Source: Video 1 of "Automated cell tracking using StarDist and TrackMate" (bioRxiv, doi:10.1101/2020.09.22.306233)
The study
The authors combine a deep-learning segmentation tool (StarDist), which finds nuclei or cells in each image, with tracking software (TrackMate), which links them from frame to frame, and try the pipeline on fluorescence and brightfield movies of different cell types.

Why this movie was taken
It is the fluorescence example, a migration recording of MCF10DCIS.com human breast cancer cells (a line expressing lifeact-RFP). Nuclei are labelled with SiR-DNA, a far-red DNA dye, shown in grey; no drug or genetic comparison is described. Single panel, spinning-disk confocal, 20x air objective, one picture every 10 min for 14 h (86 frames in the file; no clock is printed). Scale bar 200 µm. Coloured lines are local tracks of individual nuclei drawn by the software. In the matching figure, a track's colour gives its maximum instantaneous velocity (blue slow, red fast); the video caption does not say whether the same code is used here. The small dots on nuclei are not explained.

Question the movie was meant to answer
How do the labelled nuclei move over the recording, and how well do the software's tracks follow them?

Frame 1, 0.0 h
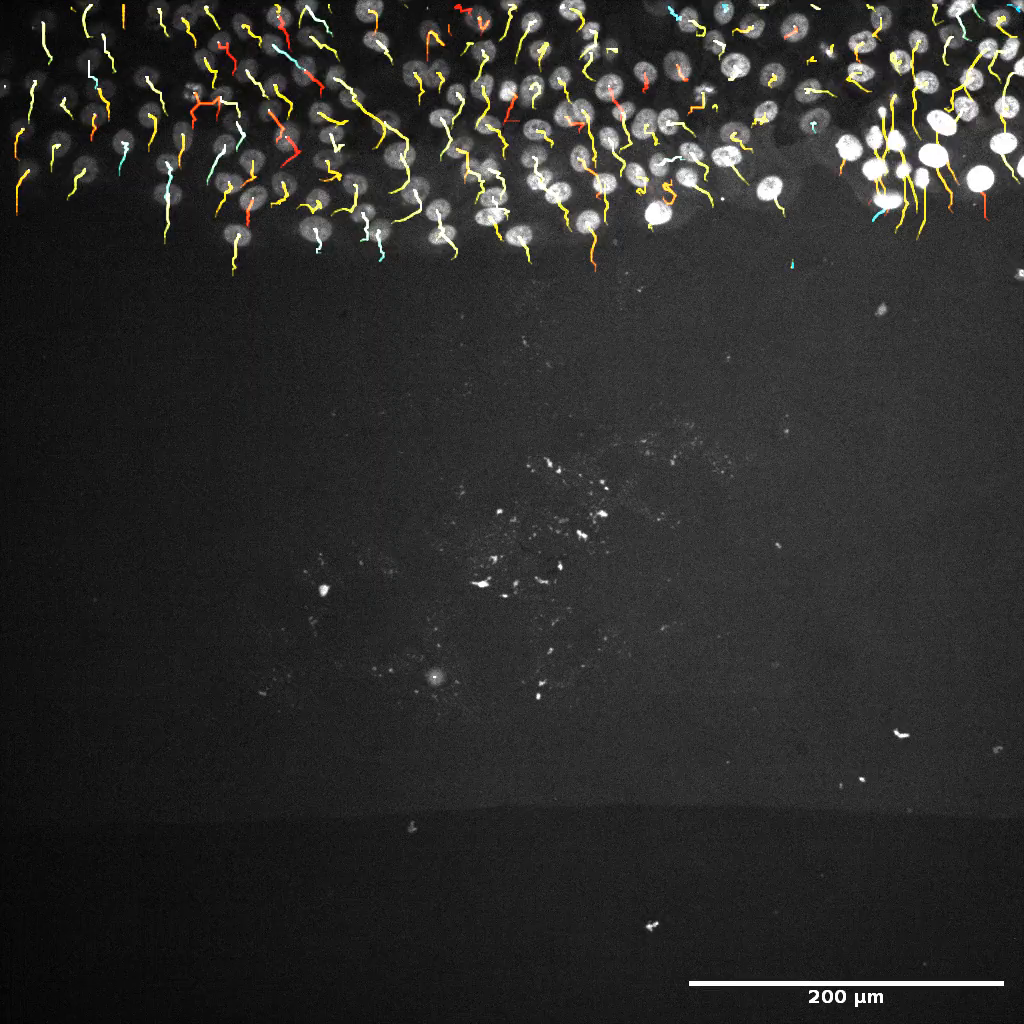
MCF10DCIS.com cells, a breast cancer line of epithelial origin, form a crowded sheet facing open substrate. SiR-DNA binds their DNA, so only nuclei report where each cell is; the actin protrusions and cell-cell junctions that would drive and coordinate movement are not shown. In other epithelial sheets, cells at a free edge extend lamellipodia toward the space and pull on their neighbours through cadherin junctions, so rows behind also advance. The recording tests how far this sheet moves collectively, and whether software can keep each nucleus's identity when neighbours are packed this closely.

At the start, the sheet occupies one side of the field, with a fairly even front and about 500 µm of nucleus-free surface ahead. Tracks already extend from the nuclei although no past exists, so they must show upcoming positions. Most point into the space, including those several rows back, which forecasts directed advance; some sharply kinked ones could be real turns or linking errors. Nuclei toward one end of the front, especially one cluster, look far brighter. Lighting explains part of this, because the empty substrate is also more than twice as bright on that side; the cluster's excess over its neighbours probably reflects greater dye uptake or more compact chromatin. One tiny track in the open area lies on no nucleus yet, so it forecasts a later arrival or is a false detection.

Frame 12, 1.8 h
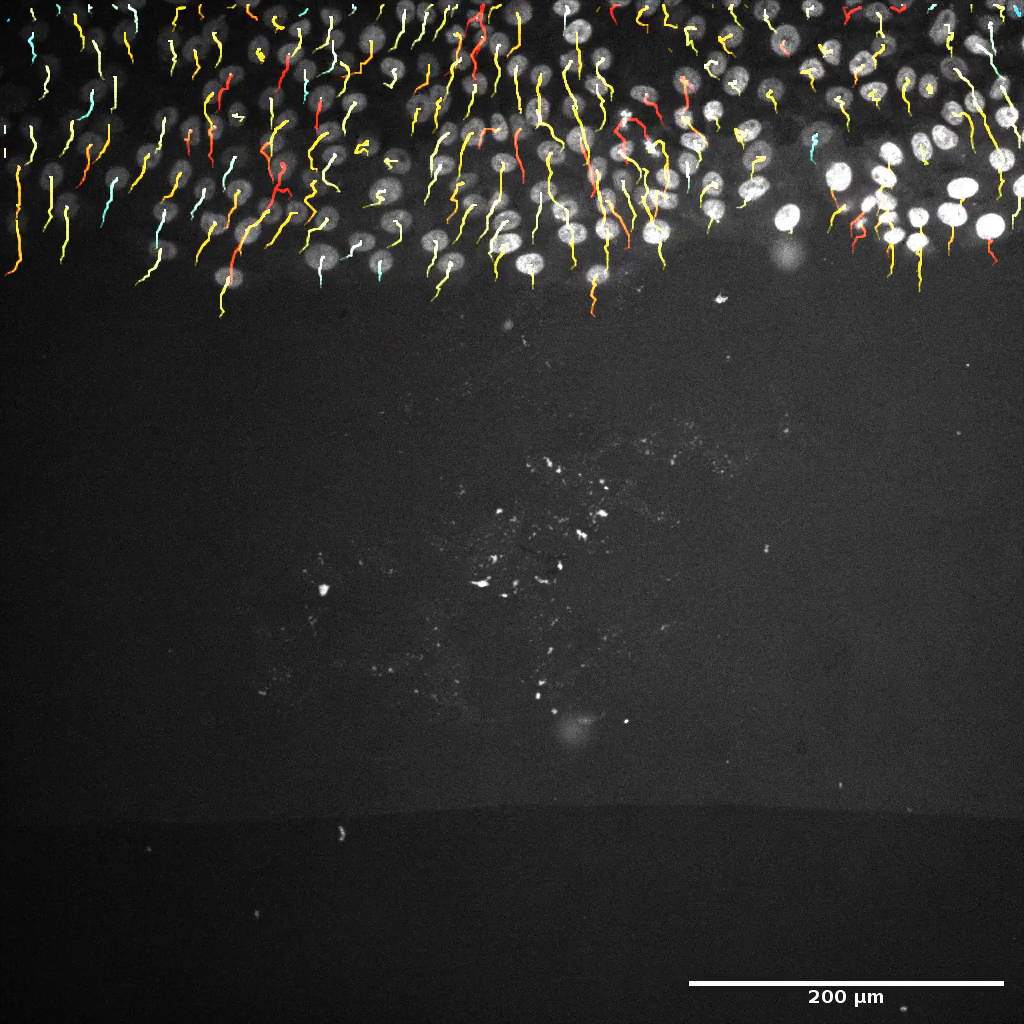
The sheet has moved into the open surface as one body. Front-row nuclei advanced about 20-35 µm, roughly 10-19 µm per hour, and rows behind shifted the same way, so the front stayed fairly even. This fits cells pulling on neighbours through junctions, though pushing from the crowded rear or independent crawling with a shared bias would look similar in nuclei alone. Nuclei deeper in, on the side behind the strongly stained cluster, drifted less straight, so coordination is uneven.

The tracks pass this first test: several front nuclei now sit close to where their initial tracks ended, and the new lines again run only ahead of them. Kinked tracks in the cluster remain doubtful, because the nuclei there changed places at close range.

A blurred, round body settled on the tiny track in the open area by 1.0 h. It is probably a rounded loose cell or debris above the focal plane, so the software detected something real, but not a migrating sheet cell.

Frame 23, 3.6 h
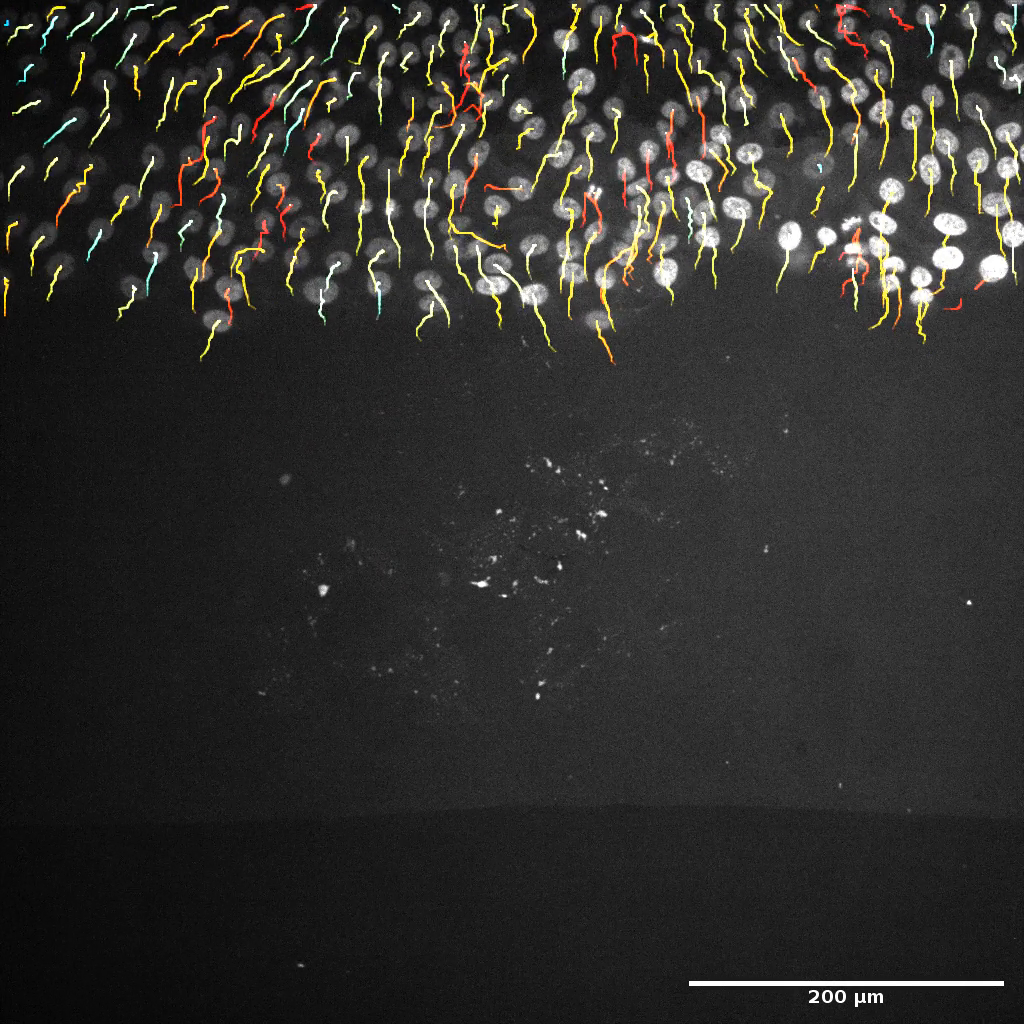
The sheet keeps advancing as a connected front at about its earlier pace: most front-row nuclei gained roughly 20-30 µm (11-16 µm per hour). One strongly stained nucleus beside the cluster gained only about 12 µm, so a shallow bay is forming there. Rows behind the cluster, which drifted earlier, now carry longer, straighter tracks toward the space. That suggests coordination is spreading rearward, probably as advancing cells pull on followers. Rear rows on the opposite side move obliquely but in parallel, a sign of local coordination.

One strongly stained nucleus probably entered mitosis. Its chromatin broke into a ring of clumps by 3.3 h, and a compact, irregular bar lay nearby at 3.6 h, although apoptotic fragmentation remains possible. Such rapid shape changes challenge segmentation, and a hooked track ahead of the cluster lies on no visible nucleus, so it is doubtful.

The blurred body stayed in place until the front reached it at about 2.1-2.3 h; it then dimmed and now lies beside the lagging nucleus. The sheet has apparently picked it up, so it probably sits above the substrate on an advancing cell.

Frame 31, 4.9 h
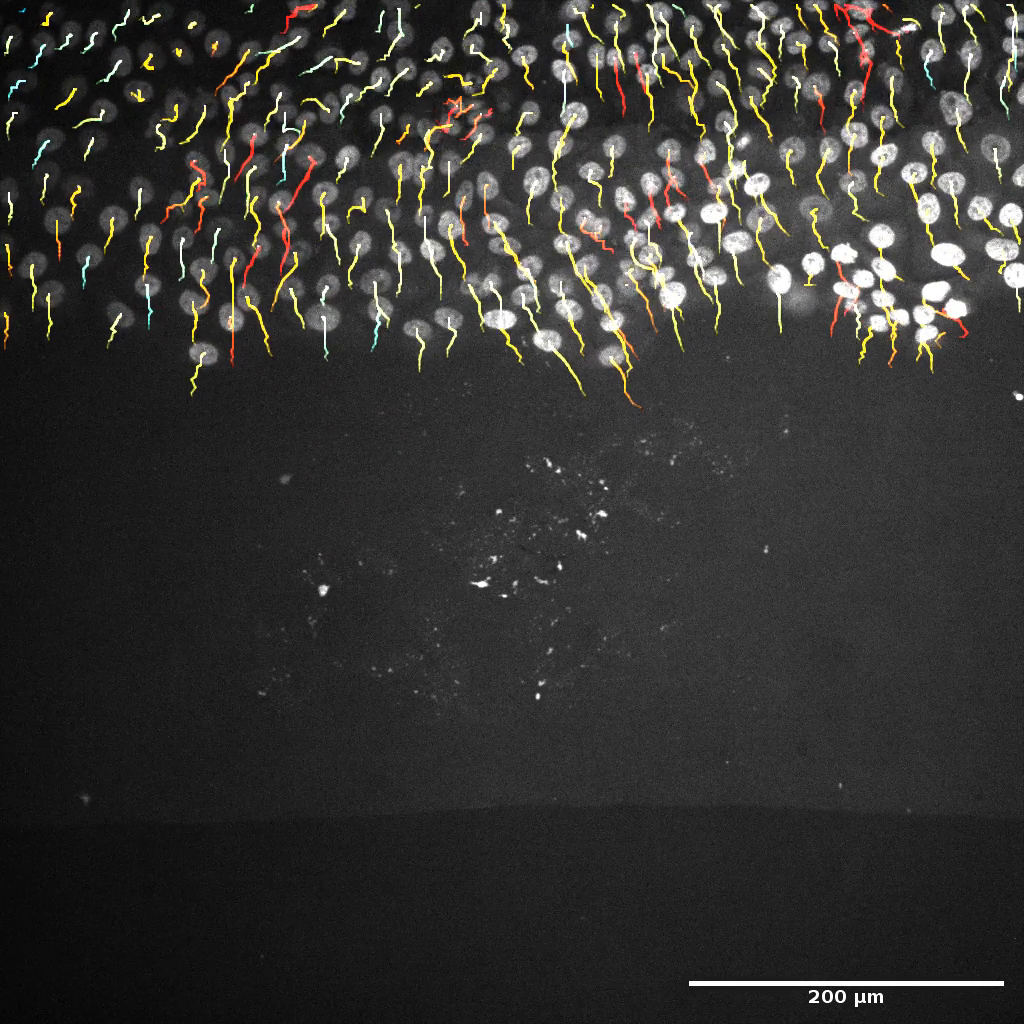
The sheet keeps closing on the open surface while some of its cells divide. Most front-row nuclei gained about 15-30 µm (roughly 12-23 µm per hour), at or slightly above the earlier pace. The strongly stained nucleus lagging beside the cluster gained about 28 µm, so the bay has stopped deepening, possibly because its neighbours are pulling it along.

Coordination fades toward the rear on the side away from the cluster: tracks there are now short and curled, so the rearward spread I proposed is not uniform.

Behind the front, clumped chromatin has given way to two small adjacent nuclei, probably daughters. Farther back, another nucleus clumped by 4.4 h and formed a bar by 4.8 h, as in mitosis. Beside the cluster, a large nucleus became a dim ring of clumps at 4.1-4.3 h, and a compact nucleus lay there by 4.8 h; division is likely, but I cannot identify a sister. That nucleus now occupies the hooked track I doubted, so the track probably showed a real upcoming position.

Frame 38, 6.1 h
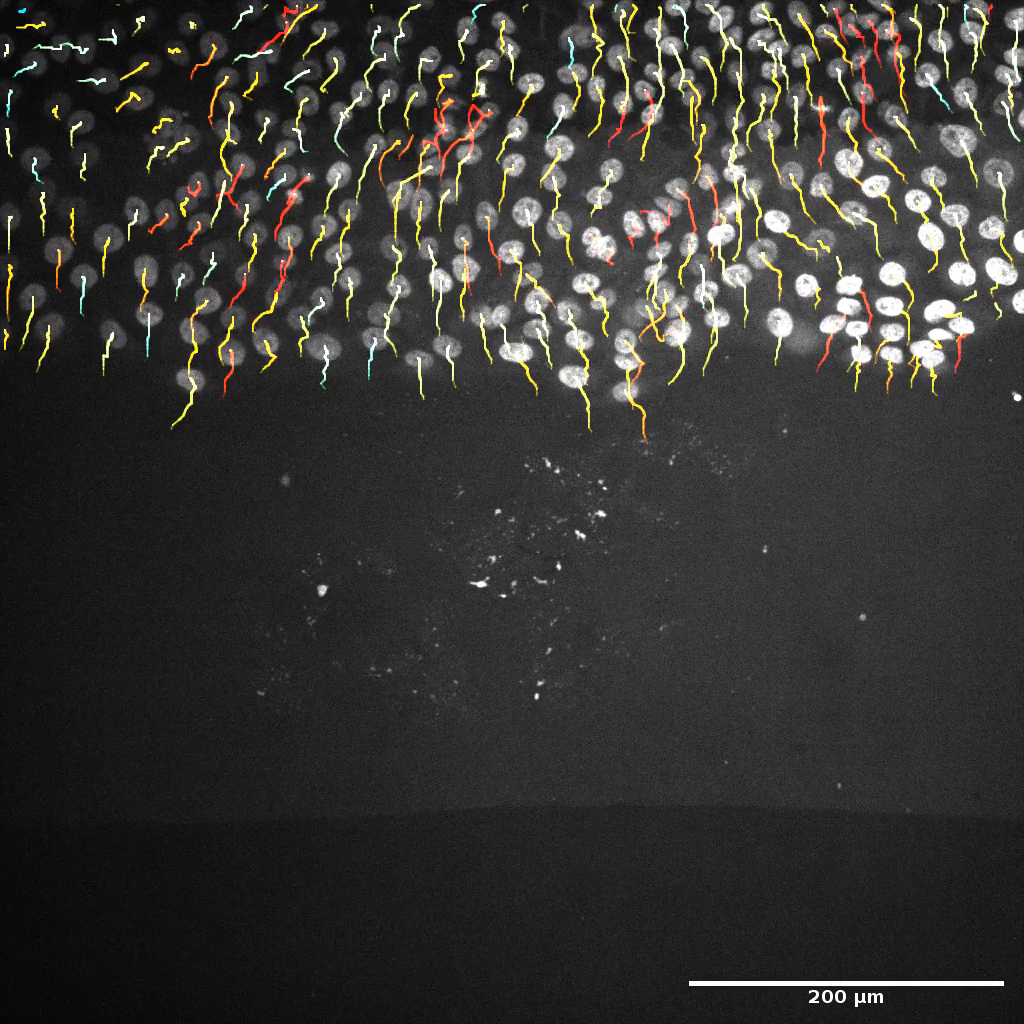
The sheet is still moving as a connected front at its earlier pace: most front-row nuclei gained about 14-28 µm (12-24 µm per hour). The foremost few keep roughly the same lead over their neighbours, and the bay is no deeper, so no cell is breaking away; junctions probably hold fast and slow cells together.

The strongly stained cluster has loosened from a jumble into short files pointing at the space, perhaps because cells there now have room to align. The blurred body that the front met earlier travelled about 29 µm beside the bay nucleus, so it is probably a rounded cell or debris riding on the sheet. Rear tracks away from the cluster remain short, some sideways.

The probable daughters near the cluster stay side by side while advancing. On the far side, a nucleus condensed into a bright bar by 5.4 h and split by 5.9 h into two bodies, now about 15 µm apart on shared track lines, which favours division over death. Farther back behind the cluster, a thin chromatin bar suggests another metaphase plate.

Leading nuclei still follow their forecast lines. A strongly stained nucleus at the cluster's edge moved only a few micrometres, so its forecast line is short; part of it is hidden against its saturated nucleus, but it keeps its own track.

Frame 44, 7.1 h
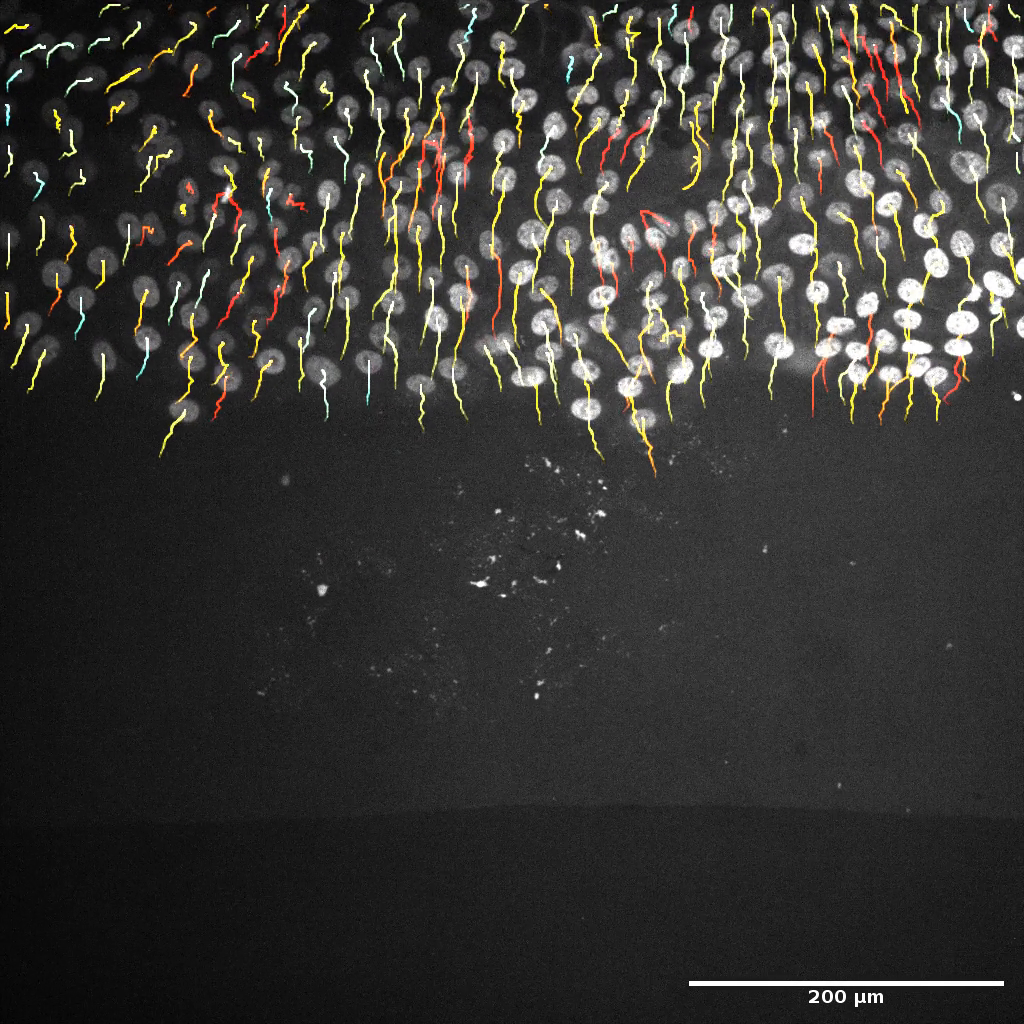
The sheet still advances as one body, but its front is becoming less even. Three foremost nuclei gained about 20-22 µm, while most front-row neighbours gained 14-18 µm and the strongly stained cluster about 12-14 µm. This revises my 6.1 h point that leaders merely kept their lead: they are now slowly extending it, with followers filed close behind. They probably act as leader cells with stronger traction, although local differences in crowding could do the same.

Crowding is clearest in the cluster, where one nucleus emerged between its neighbours and has stayed thin and flattened across the direction of travel. No daughters separated, so squeezing is more likely than metaphase.

Two divisions reached separation. The earlier bar farther back has given way to two nuclei spaced across its former plane, each with a track. On the cluster's outer side, a nucleus became a ring of clumps by 6.3 h, a bar by 6.6 h and two small bodies about 10 µm apart by 6.8 h; both sit on track segments already drawn ahead of them.

Leaders still follow their forecast lines. The bright nucleus at the cluster's edge gained only about 7 µm and keeps its own line, which a follower's track now overlaps.

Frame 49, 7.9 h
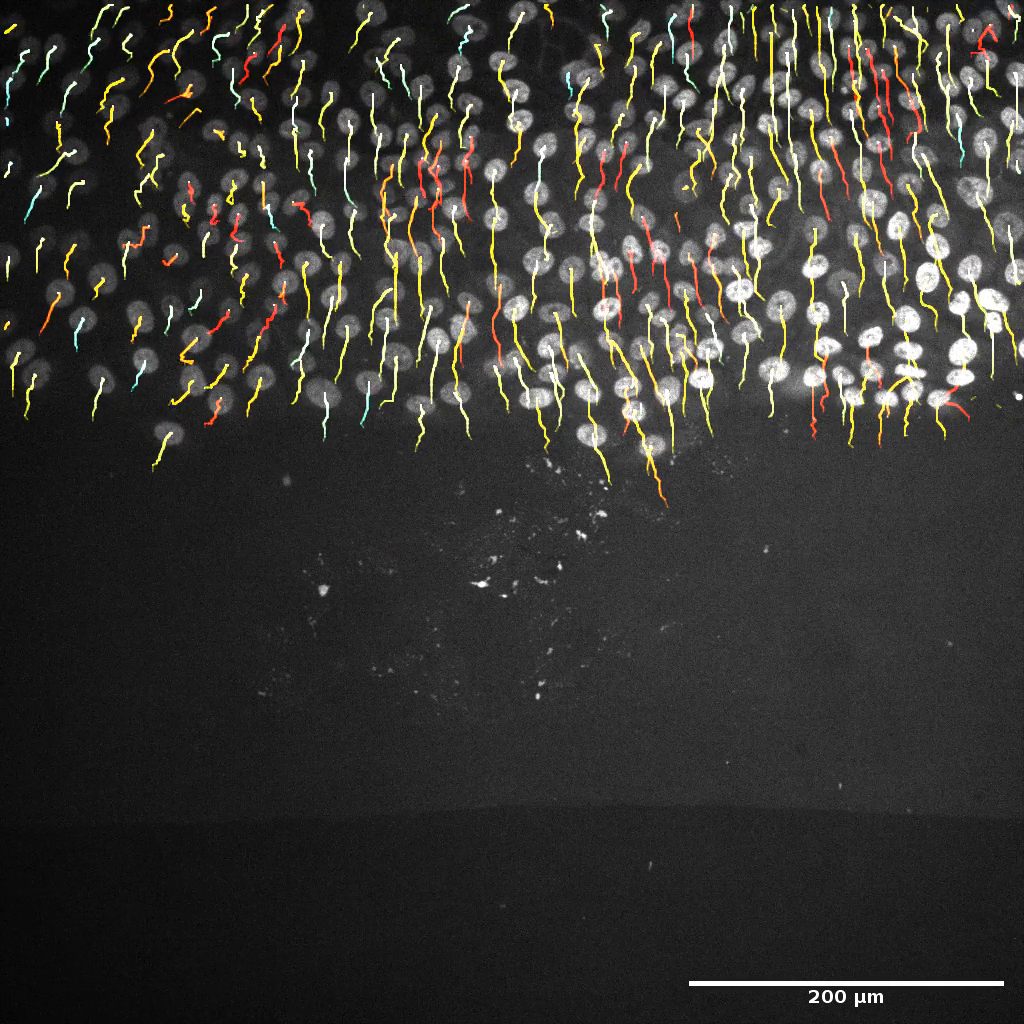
The sheet keeps closing the space at its established pace, while its leaders extend their lead. The three foremost nuclei gained about 17-19 µm (21-23 µm per hour), against 13-15 µm for most front-row neighbours. Behind the farthest leader, followers remain filed close together, which fits a finger held by junctions rather than a cell escaping. The strongly stained cluster now gains about 14-16 µm and no longer falls further behind ordinary front cells.

Within the cluster, nuclei stack one behind another, and one remains thin across the direction of travel. No daughters separate, which strengthens compression over metaphase; followers probably press on slower cells ahead.

Far from the front, on the side away from the cluster, several formerly sideways tracks now slope toward the space, so some rear cells may be aligning, although tracks nearer the front there stay kinked.

Leaders keep to their forecasts. At the cluster's far edge, a sharply kinked track passes sideways between adjacent nuclei, probably an identity swap.

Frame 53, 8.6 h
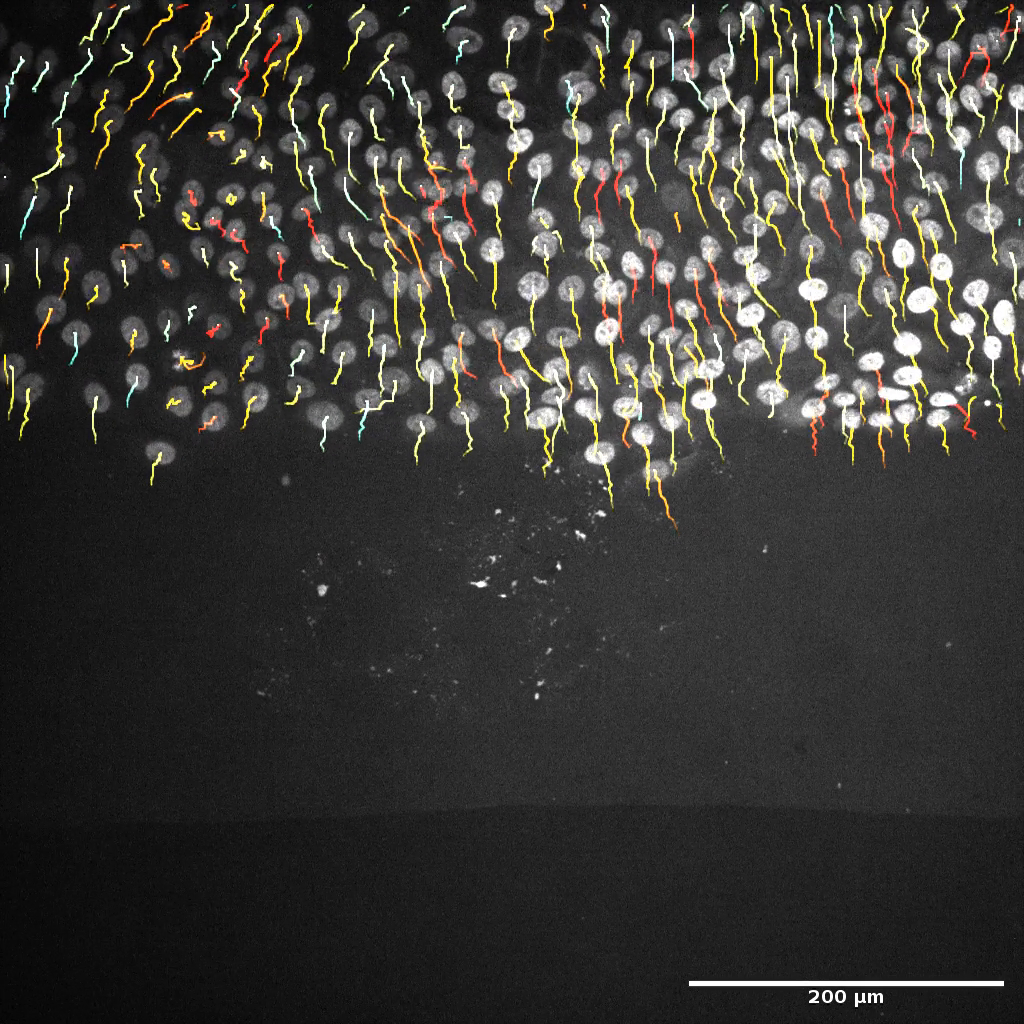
The sheet advances at its established pace, and its farthest finger lengthens only slightly. The farthest leader and the follower close behind each gained about 15 µm in 40 min (23 µm per hour), against about 11 µm for the second leader, 12-14 µm for the strongly stained cluster and 9-14 µm for most of the far side. The lagging nucleus in the bay gained about 13-15 µm, keeping pace with the cluster but still roughly 18 µm behind its front, so neighbours or followers probably hold it in step. A faint, thin extension now reaches sideways and back from the leader's nucleus, probably its cell body stretched between neighbours.

Inside the cluster, one nucleus stayed thin throughout yet travelled with the sheet, and a second beside it has flattened. No daughters appeared, so compression remains likelier than metaphase. Rows 80-260 µm behind the cluster moved at 20-23 µm per hour, at least as fast as its front, so they may be pressing on it.

Far from the cluster, mid-depth tracks remain short and tangled while rows behind slope toward the space, so coordination is patchy. One nucleus there broke into clumps, probably in prometaphase.

Behind the main finger, a dim nucleus lost its track yet remains visible; a short segment just ahead may be its later position, a broken track.

